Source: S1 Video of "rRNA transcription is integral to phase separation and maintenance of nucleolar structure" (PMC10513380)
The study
The authors use mouse embryos lacking RNA polymerase I (Pol I) subunits, and embryos and human induced pluripotent stem cells (hiPSCs) treated with a Pol I inhibitor, to ask how ribosomal RNA transcription relates to the structure of the nucleolus.

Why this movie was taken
To follow the nucleolus live during Pol I inhibition. The hiPSCs (line AICS-0086 cl.147) carry tags on three endogenous proteins, one per nucleolar compartment: UBF (HaloTag, grey) for the fibrillar center, fibrillarin FBL (GFP, green) for the dense fibrillar compartment, and NPM1 (RFP, blue) for the outer granular component. The Pol I inhibitor BMH-21 (1 µM) was added after the first frame. Single panel with the channels overlaid, several cells in view, spinning disc microscope; no untreated cells are shown. The caption gives one image every 10 min for 5 h, but the printed clock runs from 0 to 245 min over 50 frames, which would be about 5 min per frame; the true interval is uncertain. Scale bar 10 µm.

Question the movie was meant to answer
Do the number, shape, size or arrangement of the three nucleolar compartments change after BMH-21 is added, and if so, how and when?

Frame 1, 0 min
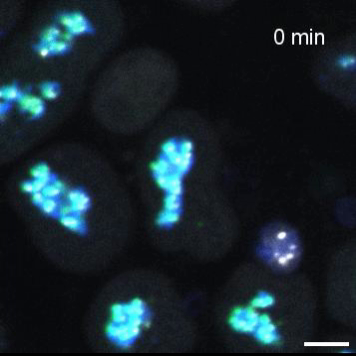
The nucleolus is a ribosome factory built around active ribosomal RNA genes. UBF holds rDNA chromatin open in the fibrillar centers, and Pol I transcribes at their border with the dense fibrillar compartment, where FBL helps process and methylate the new rRNA. The transcripts then move out into the NPM1-rich granular component for pre-ribosome assembly. Other work suggests that this outward flow of RNA helps keep the layers nested. BMH-21, known to intercalate into GC-rich DNA and block Pol I, will test whether the architecture depends on transcription.

Before the drug, these hiPSCs have nucleoli typical of active, proliferating cells: large, irregular and lobed, up to about 20 µm long in the central cell. Many FBL-rich beads, some with brighter UBF-containing spots, are packed together through each nucleolus, and NPM1 overlaps them and extends to the margins. This fits many transcription units working in parallel, though rRNA synthesis itself is not measured here. Nuclei showing only faint nucleoplasmic signal probably have nucleoli outside the focal plane.

One small, round body differs: it has intense UBF foci, diffuse NPM1 and almost no FBL. It may be a dying cell with a condensed nucleus, or less likely a mitotic cell, and its state cannot be a drug effect.

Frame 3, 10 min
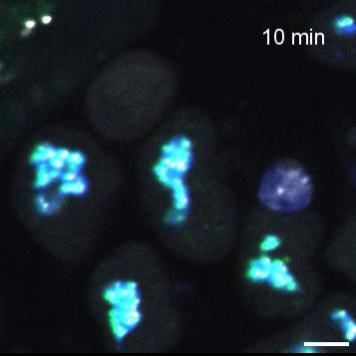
Most nucleoli keep their active-type architecture through these first 10 minutes: they stay lobed, with packed FBL beads, UBF spots and overlapping NPM1. Either BMH-21 has not yet fully blocked Pol I, or the layers outlast an early loss of transcription. Small changes in lobe shape, such as the dimmer tip of the central nucleolus, may reflect nuclear movement or focus.

The large nucleus at the upper left is the exception. Both of its nucleolar groups lose NPM1 enrichment by 5 min, leaving dispersed FBL around intense UBF strands and foci, and by 10 min compact UBF foci stand out against weak, diffuse FBL. This resembles mitotic entry, when CDK1 is known to silence Pol I and disperse processing factors while UBF stays on rDNA. That would explain why its neighbours do not follow, though an unusually fast drug response cannot be excluded.

The FBL-poor round body enlarges while its UBF becomes more diffuse; its identity remains unresolved.

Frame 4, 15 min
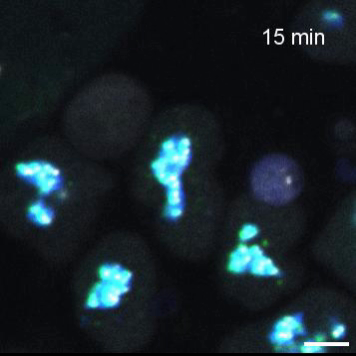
Pol I inhibition has still not visibly taken apart the layered nucleolus. FBL beads with UBF spots remain packed together within NPM1 in all the clearly seen nucleoli, so the architecture is outlasting at least the first minutes of drug exposure.

The leftmost nucleolus changes most, from an open, lattice-like network to a compact lobe and a smaller separate one. Each piece keeps all three markers, and the lower lobe was only faint before, so nuclear rotation or a focal shift is more likely than fission. The central nucleolus's dim tip is bright again, which supports the earlier focus explanation.

Small FBL-rich puncta without obvious NPM1 lie beside the right-hand nucleolus. One was already visible at 10 min, and they could be Cajal bodies, which also contain FBL.

The upper-left nucleus no longer shows its UBF foci, leaving only a faint haze, so its suspected mitosis cannot be confirmed. The FBL-poor round body becomes more uniform, with one prominent UBF focus remaining.

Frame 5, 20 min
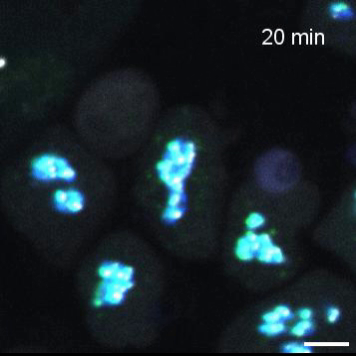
The nucleoli still hold their three layers together at 20 minutes, so any block of Pol I has not yet produced clear segregation. In the central and right-hand cells, FBL beads and UBF spots stay packed with NPM1 in nearly the same lobed outlines. The leftmost nucleolus's two lobes sit closer together and are turned, each keeping all three markers, which again suggests nuclear rotation rather than fission.

The lower-right nucleus is the one to watch: its large mass now appears as several smaller, smoother lobes with clear gaps. This could be early fragmentation, but the nucleus has shifted and more of it is in view, so a new optical section explains it equally well. An FBL-rich bead shows at the edge of the lower-left nucleolus, but most nucleoli have carried a thin FBL fringe on one shared side since before the drug, so a small channel offset explains it at least as well as unmixing.

In the upper-left cell, an intense UBF focus with little FBL or NPM1 is back at the edge of view, as expected of UBF held on rDNA in mitosis. The FBL-poor round body looks smaller and loses its UBF focus, perhaps by leaving the focal plane.

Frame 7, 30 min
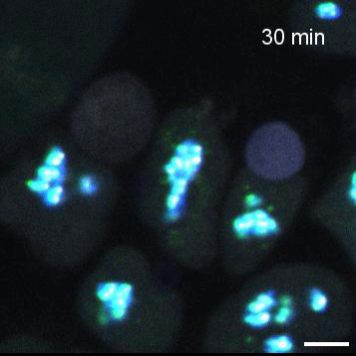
The nucleoli remain layered 30 minutes into drug exposure, with no convincing parting of FBL from NPM1. FBL-rich margins appear on the lower-left nucleolus, where the margin extends along one side by 25 min and then dims, and on the small upper lobe of the right-hand nucleolus. Both lie on the side where most nucleoli already had a thin FBL fringe before the drug, so a small channel offset probably produces them.

In the lower-right nucleus, two small lobes look FBL-rich with weak NPM1 while neighbouring lobes keep all three markers. Falling rRNA output could let dense fibrillar material separate in this way, but these lobes have looked so since they came into view and are partly out of focus. FBL-rich specks were also already present around the central and right-hand nucleoli. The leftmost nucleolus again regroups with all its markers, fitting rotation.

The FBL-poor body becomes a larger, smooth sphere, about 13 µm across, of uniform NPM1 without chromosome-shaped exclusions, favouring a swelling, dying cell over mitosis.

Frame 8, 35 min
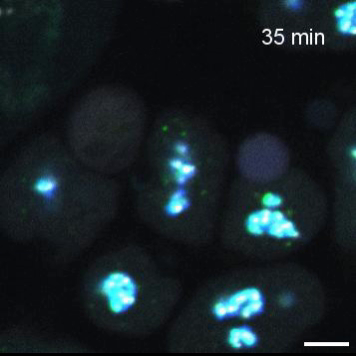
The layered nucleoli are still intact, and the apparent differences between them come mostly from a change of optical section. In the right-hand nucleolus, FBL looks concentrated on one side of the small upper lobe, but that side has been FBL-rich since before the drug and matches the fringe on other nucleoli. It is therefore more likely a small channel offset than dense fibrillar material collecting at the surface.

The lower-right nucleus's FBL-rich lobes are replaced by a continuous, curved string of UBF-containing beads edged by NPM1, and the lower-left nucleolus is compact without its FBL-rich margin. The earlier suggestion of fragmentation in the lower-right nucleus therefore looks more like a change of optical section.

The central nucleolus appears as smaller pieces in a line, and the leftmost as one small body. Because nucleoli changed across the field together, a focal shift is likelier than sudden breakup. Sharp FBL puncta without NPM1 in the central nucleus could be Cajal bodies or released FBL.

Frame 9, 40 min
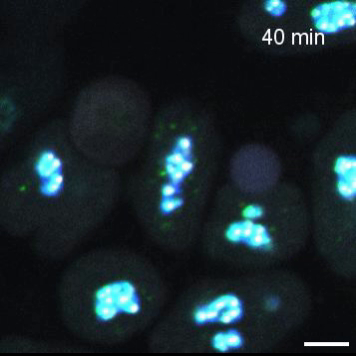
The nucleoli still hold their three layers together, and their UBF spots look rounder and more distinct, though not clearly fewer. In the right-hand nucleolus, the main mass shows about four discrete, round UBF spots where they were more irregular at 35 min, and the central and lower-left nucleoli also look like clusters of rounded beads within NPM1. If rRNA output is falling, dense fibrillar material that is no longer being pulled outward would be expected to round up and fuse, but sharper focus could give the same look.

The FBL-rich side of the right-hand nucleolus's small upper lobe is unchanged and, having been there since before the drug, says nothing about separation.

The leftmost and central nucleoli regain much of their size with all three markers, so their apparent shrinkage was mainly a focal shift. Faint FBL puncta persist around the central nucleolus, and one lies in the leftmost nucleus, still compatible with Cajal bodies or released FBL.

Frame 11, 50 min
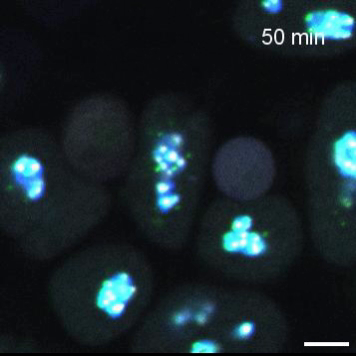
The layers still hold at 50 minutes, and UBF sits in rounded spots within FBL and NPM1, without a clear fall in their number. In the leftmost nucleolus, the beads resolve into a few round units with bright UBF spots, joined by a bridge of NPM1 with little FBL. In the central nucleolus, about nine UBF foci are visible at both 45 and 50 min; its upper mass looks like separate small beads at 50 min, but all markers there dim together, so it is probably leaving the focal plane. With less new rRNA, dense fibrillar material would be expected to retract and round up around the rDNA, but these frames do not yet show it.

In the right-hand cell, the upper lobe has all three markers by 50 min and touches the main mass, so it stays part of a layered nucleolus.

In the lower-right nucleus, the beaded string blurs while a small neighbouring nucleolus sharpens, fitting a tilting nucleus rather than disassembly. FBL-rich specks persist around the central nucleolus.

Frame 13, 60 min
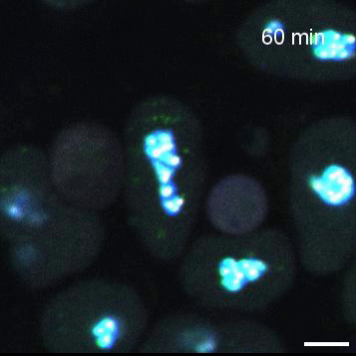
At about an hour, the nucleoli are compact and lobed but still layered, so BMH-21 has not yet produced clear segregation. In the right-hand nucleolus, the upper lobe folds against the main mass by 55 min and stays there at 60 min, with round UBF spots still inside FBL and NPM1. The lower-left nucleolus goes from a long cluster of beads to about three rounded units, and its section falls by almost half. That fits dense fibrillar material coalescing as rRNA output falls, but a shallower optical section could look the same.

The central nucleolus brightens into a bulky, continuous chain, still nearly 20 µm long with about nine UBF foci, so it has not begun to compact. The leftmost nucleolus blurs out of focus, leaving its rounded units unconfirmed.

FBL puncta form a cluster beyond one end of the central nucleolus and a few at the other. There are about ten, no more than at 30-40 min, so a steady release of FBL is not evident yet, although they seem too numerous to be Cajal bodies alone.

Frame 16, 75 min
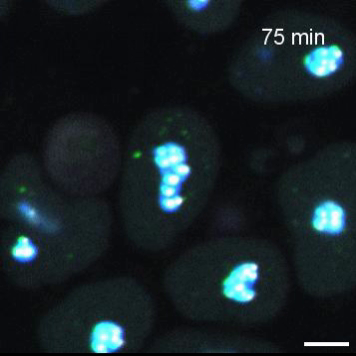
The nucleoli are becoming more compact, and their FBL/UBF material is resolving into rounded units, though most of it still sits within NPM1. The right-edge nucleolus loses its small side lobe by 65 min and goes from a ring to a smaller body with two beaded rows by 75 min. The central nucleolus shortens from about 19 to 16 µm into a tight chain of beads. Both changes fit dense fibrillar material rounding up as rRNA output falls, but the central nucleus also becomes shorter and wider, which could itself compress the chain.

In the nucleus below the fading FBL-poor sphere, the nucleolus folds into a crescent with NPM1 exposed in its notch and an FBL fringe opposite. This may be early polarization, although similar fringes elsewhere suggest some channel offset.

FBL puncta in the central nucleus become fewer, and one brighter body appears by 75 min; coalescence is possible, as is focus. That weakens the idea of steadily increasing FBL release.

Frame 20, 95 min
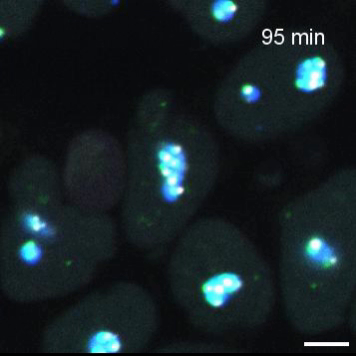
Nucleolar segregation is now visible in several cells: UBF and FBL are gathering into compact units at the surface, leaving NPM1 beside them instead of around them. The clearest case is the small nucleolus in the upper-right nucleus, which is a faint NPM1 body at 75 min, sharpens, and by 90 min carries a UBF/FBL cap that persists at 95. The right-edge nucleolus goes from two beaded rows to one dominant UBF spot, then to UBF/FBL foci at opposite ends of NPM1, though changing focus contributes. The caps face different directions, so channel offset alone cannot explain them.

Probably, without nascent rRNA to spread them, the rDNA-associated layers retract and fuse, and the granular component no longer encloses them. Larger nucleoli lag: the central chain shortens to about 13 µm but stays beaded, with NPM1 exposed along parts of its margin, and the crescent keeps its NPM1-filled notch until it turns.

The brighter FBL body near the central nucleolus dims by 80 min and does not persist, so coalescence of puncta there is unsupported.

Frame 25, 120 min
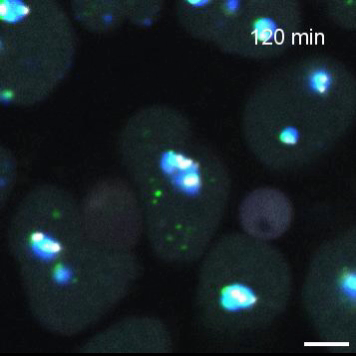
Segregation is now spreading to the larger nucleoli that lagged at 95 min. In the central cell, the beaded chain opens by 110 min into a few discrete UBF foci with FBL, and by 120 min bright UBF/FBL masses lie against two bulky NPM1 lobes. In the leftmost nucleus, the upper nucleolus becomes an NPM1 body with a UBF/FBL mass at each end, and the lower one carries an FBL cap that persists from 105 min. The small upper-right nucleolus keeps its cap, although its orientation changes, and a nucleus entering at the upper left carries a UBF-capped nucleolus too. Probably, with little new rRNA, neighbouring rDNA units fuse and pull FBL with them, while NPM1 stays behind as a separate phase.

The nucleolus in the lower-middle nucleus becomes more compact but remains mostly overlapped, so timing differs between cells. Its larger upper-right counterpart appears to shrink abruptly at 110 min, partly a focal change.

FBL puncta are again conspicuous in the central nucleus, supporting some release, but they fluctuate with focus. The smooth NPM1-diffuse sphere that appears at 105 min lies above the same neighbour as the FBL-poor sphere that faded at 70-75 min, so it is probably the same dying cell returning to focus.

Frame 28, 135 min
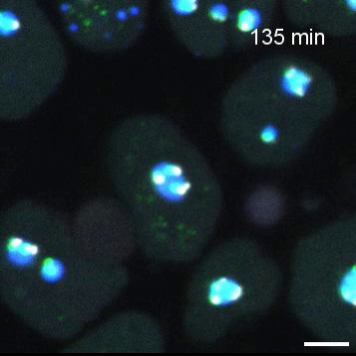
Segregation is maturing in the larger nucleoli: the granular component rounds up while UBF gathers into a few foci at its edge. In the central cell, two NPM1 lobes merge by 125 min into one smooth body, and three marginal UBF foci stand out from 130 min, with FBL still overlapping NPM1 beside them. This fits liquid-like NPM1 relaxing once nascent rRNA no longer stretches it. The leftmost nucleolus now has two UBF/FBL caps on the same side, above bare NPM1. The lower-middle and larger upper-right nucleoli also show UBF at their margins, but FBL still largely fills their NPM1, suggesting that UBF moves outward before FBL fully separates.

A nucleus at the top edge comes into focus with scattered round NPM1 bodies and separate FBL puncta. It may have left mitosis without Pol I activity to rebuild nucleoli, but its history is not visible. The central cell's FBL puncta become dimmer and finer, so progressive release remains unproven.

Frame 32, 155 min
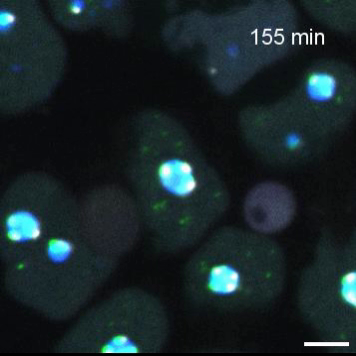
Segregation is settling into a common form: rounded NPM1 bodies carry a few UBF foci at their margins. The central nucleolus smooths while keeping three foci, and the lower-middle one resolves several around a rounder body. FBL accompanies the foci but still overlaps much of NPM1, so its separation remains incomplete. The leftmost nucleolus's foci now face the other way, probably through rotation.

Discrete FBL puncta now appear in several nuclei and form larger patches in the central one. This strengthens the case for FBL release, though focus still contributes.

The upper nucleus with three capped nucleoli behaves differently. From 145 min its diffuse signal rises as its nucleoli shrink; by 150 min UBF, FBL and NPM1 occupy partly separate spots, and by 155 min little remains in an irregular outline. Mitotic entry or cell damage could explain this disassembly; no chromosomes are resolved. The neighbouring top-edge nucleus gains UBF/FBL-capped NPM1 bodies, possibly nucleoli reforming already segregated.

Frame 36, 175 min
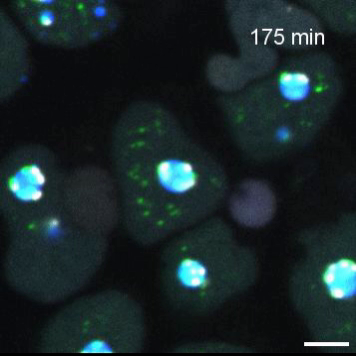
Segregation now reaches its most complete form in the leftmost nucleus, where the smaller nucleolus sorts into three neighbouring domains. By 165-170 min its UBF cap and an FBL lobe sit side by side on nearly bare NPM1, before it drifts out of focus by 175 min. FBL has therefore parted from NPM1 and, partly, from UBF. The larger nucleolus above it keeps several UBF foci around its rim, but FBL still overlaps its NPM1, probably because more rDNA units and material must sort.

FBL puncta multiply in the central nucleus, from several patches to a dozen or more spread through the nucleoplasm, and increase in the upper-right and top-edge nuclei too. Their persistence over successive frames strengthens the case for FBL release, though new assembly from the diffuse pool is possible.

The upper cell that lost its nucleoli becomes lobed and bleb-like, still without visible chromosomes, so I now favour cell death over mitotic entry; whether the drug caused it is unknown.

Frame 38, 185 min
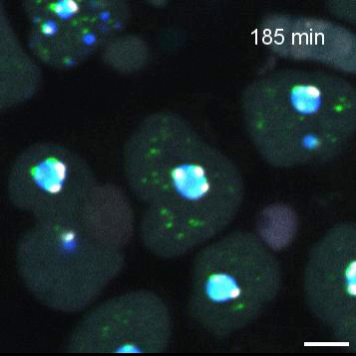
Segregation has largely reached a stable arrangement, and the remaining change lies mostly in which caps can be seen. In the larger leftmost nucleolus, UBF appears mainly along one side and at one pole by 185 min, while FBL forms distinct patches on the opposite shoulder and top. This might be FBL parting from UBF, but UBF foci stood on that shoulder at 170-175 min, so rotation or focus has more likely hidden them. The larger upper-right nucleolus also shows FBL beside its UBF at one pole, partly on the side where a channel offset adds a fringe. In the lower-middle nucleolus, several UBF spots give way to one dominant focus protruding from the edge, which could be fusion of rDNA units or rotation. The central nucleolus keeps its three foci, suggesting that complete fusion is slow or prevented.

The central nucleus's FBL puncta stay in similar clusters while the nucleus changes shape, so they may be tethered to chromatin; their number does not clearly rise further. In the top-edge nucleus, some NPM1 bodies lack caps, probably because they contain no rDNA.

The suspected dying upper cell retracts its bleb-like arm, leaving small remnants, which further favours death.

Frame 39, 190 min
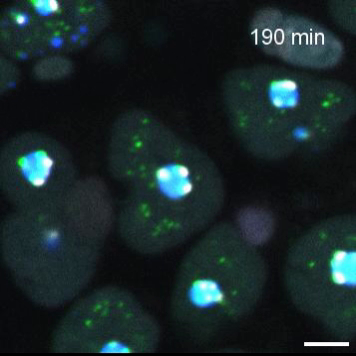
The segregated nucleoli are holding their arrangement, which suggests that sorting is now slow compared with the first two hours. The whole field shifts together, yet the central nucleolus keeps its three UBF foci in the same positions around NPM1, and the leftmost one keeps UBF at two corners with FBL at a third. Without ongoing rRNA synthesis, each rDNA cap probably stays anchored by its chromatin, so neighbouring caps seldom meet and fuse.

The lower-middle nucleolus shows several UBF-containing spots again and a less dominant edge focus, so my suggestion of fusion at 185 min is weakened and rotation or focus is likelier. In the larger upper-right nucleolus, UBF forms a broad cap with FBL at its corner, and two weaker foci sit opposite. The right-edge nucleolus, now more fully in view, also carries marginal UBF foci, while FBL still overlaps NPM1.

FBL puncta look sharper in the bottom and lower-middle nuclei, so they are widespread, although focus may explain the apparent increase.

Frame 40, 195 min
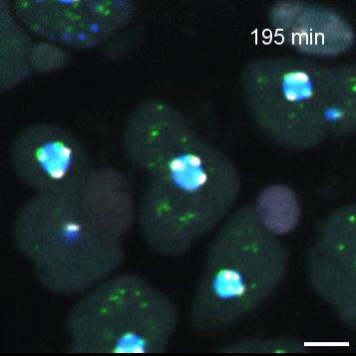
The segregated nucleoli hold their arrangement for another five minutes, as expected if sorting has nearly run its course and the rDNA caps are anchored. The cells shift together again, yet the central nucleolus keeps three UBF foci around NPM1, and the leftmost keeps UBF at two corners with FBL at a third. The lower-middle nucleolus retains its paired UBF spots and its edge focus, so these foci still have not fused.

The smaller nucleolus below the leftmost one sharpens into a compact UBF cap on an NPM1 body. Its FBL lobe from 165-170 min is not evident now, perhaps because it lies outside this section. In the larger upper-right nucleolus, the broad UBF cap and two opposite foci persist, which supports separate rDNA units on one shared granular body.

FBL puncta in the central nucleus regroup into a patch and a short streak, while the lower-middle nucleus shows a small cluster where one punctum dominated. Local clustering is possible, but both nuclei are moving and focus may contribute.

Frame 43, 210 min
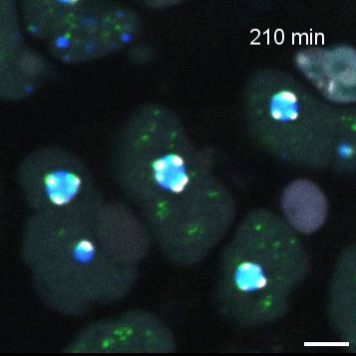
The segregated arrangement remains stable, and the smaller nucleolus in the left-hand pair now shows it in its simplest form: one compact UBF cap seated on a smooth, nearly bare NPM1 sphere. It is blurred at 200 min and crisp by 205, so focus reveals this geometry rather than a new event. A single cap probably means one rDNA cluster, or several already fused. Larger nucleoli keep multiple caps around a shared granular body, as expected if chromatin tethers hold them apart.

The larger leftmost nucleolus shows UBF from 200 min at the corner that had looked FBL-only, so UBF and FBL had probably not parted there. The central nucleolus's lower-right focus now looks double, and rotation is likelier than splitting.

FBL puncta become more evident in the lower-middle nucleus as it changes shape, which could again be focus. The top-edge nucleus shows fewer, larger NPM1 bodies; fusion is possible but not seen. The upper cell that lost its nucleoli, now a pale body at the upper right, becomes vacuolated with clumped signal, favouring death.

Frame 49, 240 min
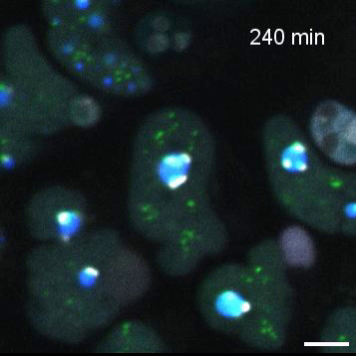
The segregated state is still holding half an hour later, most clearly in the larger upper-right nucleolus, where three UBF caps keep their spacing around one NPM1 body as the nucleus moves and narrows. That supports rDNA caps held apart by their chromatin. Two capped NPM1 bodies entering at the left edge show that the response extends to other nuclei.

Other nucleoli show fewer caps. The central one goes from four foci to a marginal focus, an elongated lower cap and a broader patch; the lower-middle one ends with a single protruding focus, though FBL still overlaps its NPM1. Slow fusion is possible, but rotation could hide caps. The leftmost nucleolus loses its three-cornered look only in the last five minutes, so rotation or focus is likelier there.

FBL puncta keep similar groupings in the central nucleus, fitting tethering. The top-edge nucleus again shows many small NPM1 bodies, so my suggestion of fusion there is unsupported.

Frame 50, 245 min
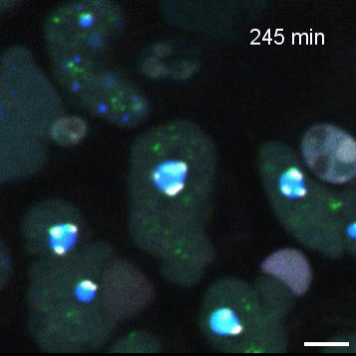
The segregated state persists to the end of the movie, and cap number looks stable rather than falling. The leftmost nucleolus again shows three UBF caps around NPM1, and the central one regains a small focus on its third side. I therefore withdraw slow fusion as an explanation for the central nucleolus's fewer caps at 240 min; rotation or focus had probably hidden one. The larger upper-right nucleolus keeps its three caps and the smaller left-hand one its single cap, fitting rDNA clusters held apart by chromatin.

FBL puncta dim in the central nucleus, while the capped bodies at the left edge disappear, both probably leaving focus. The smooth, NPM1-diffuse body bends into a crescent around its neighbour, as a soft, dying cell might.

Overall, beaded, nested nucleoli became compact NPM1 bodies with marginal UBF/FBL caps, mostly between about 75 and 155 min by the clock. That fits loss of Pol I output, although FBL separation stays incomplete and no untreated cells are shown.

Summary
The nucleolus makes ribosomes in nested layers: UBF-bound rDNA in fibrillar centers, FBL-rich processing zones around them, and NPM1-rich granular material outside. Theory suggests that nascent rRNA keeps fibrillar centers small and dispersed (PMC10630424). At 0 min the hiPSC nucleoli are large and lobed, with many FBL/UBF beads packed within NPM1. The layers outlast the first hour of BMH-21; the thin FBL fringes seen then predate the drug. From about 75 min nucleoli compact. By 95 min a small upper-right nucleolus carries a UBF/FBL cap, while the central one is still a beaded chain, shortened from about 20 to 13 µm. Larger nucleoli segregate by 110-155 min: NPM1 rounds up and UBF gathers into a few marginal foci, while FBL keeps overlapping much of the NPM1. The arrangement then holds to 245 min; the central nucleolus's section has halved, from about 110 to 45-50 µm², leaving a body about 8 µm across. Probably, once rRNA output falls, rDNA units retract and partly fuse, pulling FBL with them, and liquid-like NPM1 relaxes into a sphere. In cells given actinomycin D, UBF foci likewise coalesce into caps, apparently pulled by condensed chromatin (PMC5708645).

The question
Yes: shape, size and arrangement change, and many internal UBF/FBL beads (about 10-15 UBF foci in the central section at first) become about one to five surface caps in most nucleoli. Interphase nucleoli do not generally fragment; the central one becomes a single round body. Compare 0 and 35 min (nested), 95 min (mixed), and 185 and 245 min (capped). The movie answers clearly that segregation occurs and in what order, but only partly when and why. Its clock conflicts with the caption, so the times could be doubled. A single focal plane with moving nuclei limits counts and sizes. This movie has no untreated cells, but in the companion movie of dividing cells, untreated interphase nucleoli stay irregular while treated ones round up and cap, so imaging alone is an unlikely cause. There is no rRNA readout; in other cells 1 µM BMH-21 also produces UBF caps (PMC4147329).

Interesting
1. FBL puncta rise across the field from about 20-50 to 60 or more per frame after 175 min, and in the central nucleus they keep similar groupings for long periods (185 min). The companion's untreated field shows no such rise while its treated field does, so the increase is probably drug-related. They could be released FBL held near chromatin, or Cajal bodies; some precede segregation. Coilin staining and photoconverted nucleolar FBL would test this.

2. Caps share one NPM1 body without visibly fusing: three persist on the leftmost nucleolus, while its smaller neighbour has one (245 min). Chromatin tethers may keep rDNA clusters apart. I am moderately confident that cap number is stable, less so of the cause. 3D tracking with rDNA FISH and chromosome-specific probes could test it.

3. The top-edge nucleus holds many small NPM1 bodies, some capless, with separate FBL puncta (185, 245 min). In the companion movie, nuclei that leave division under BMH-21 look just like this, whereas untreated ones rebuild a few nucleoli. It therefore probably left mitosis unable to rebuild nucleoli, though its history is unseen here. Tracking histone-labelled cells through division, then washing out the drug, would tell whether the bodies can still fuse.

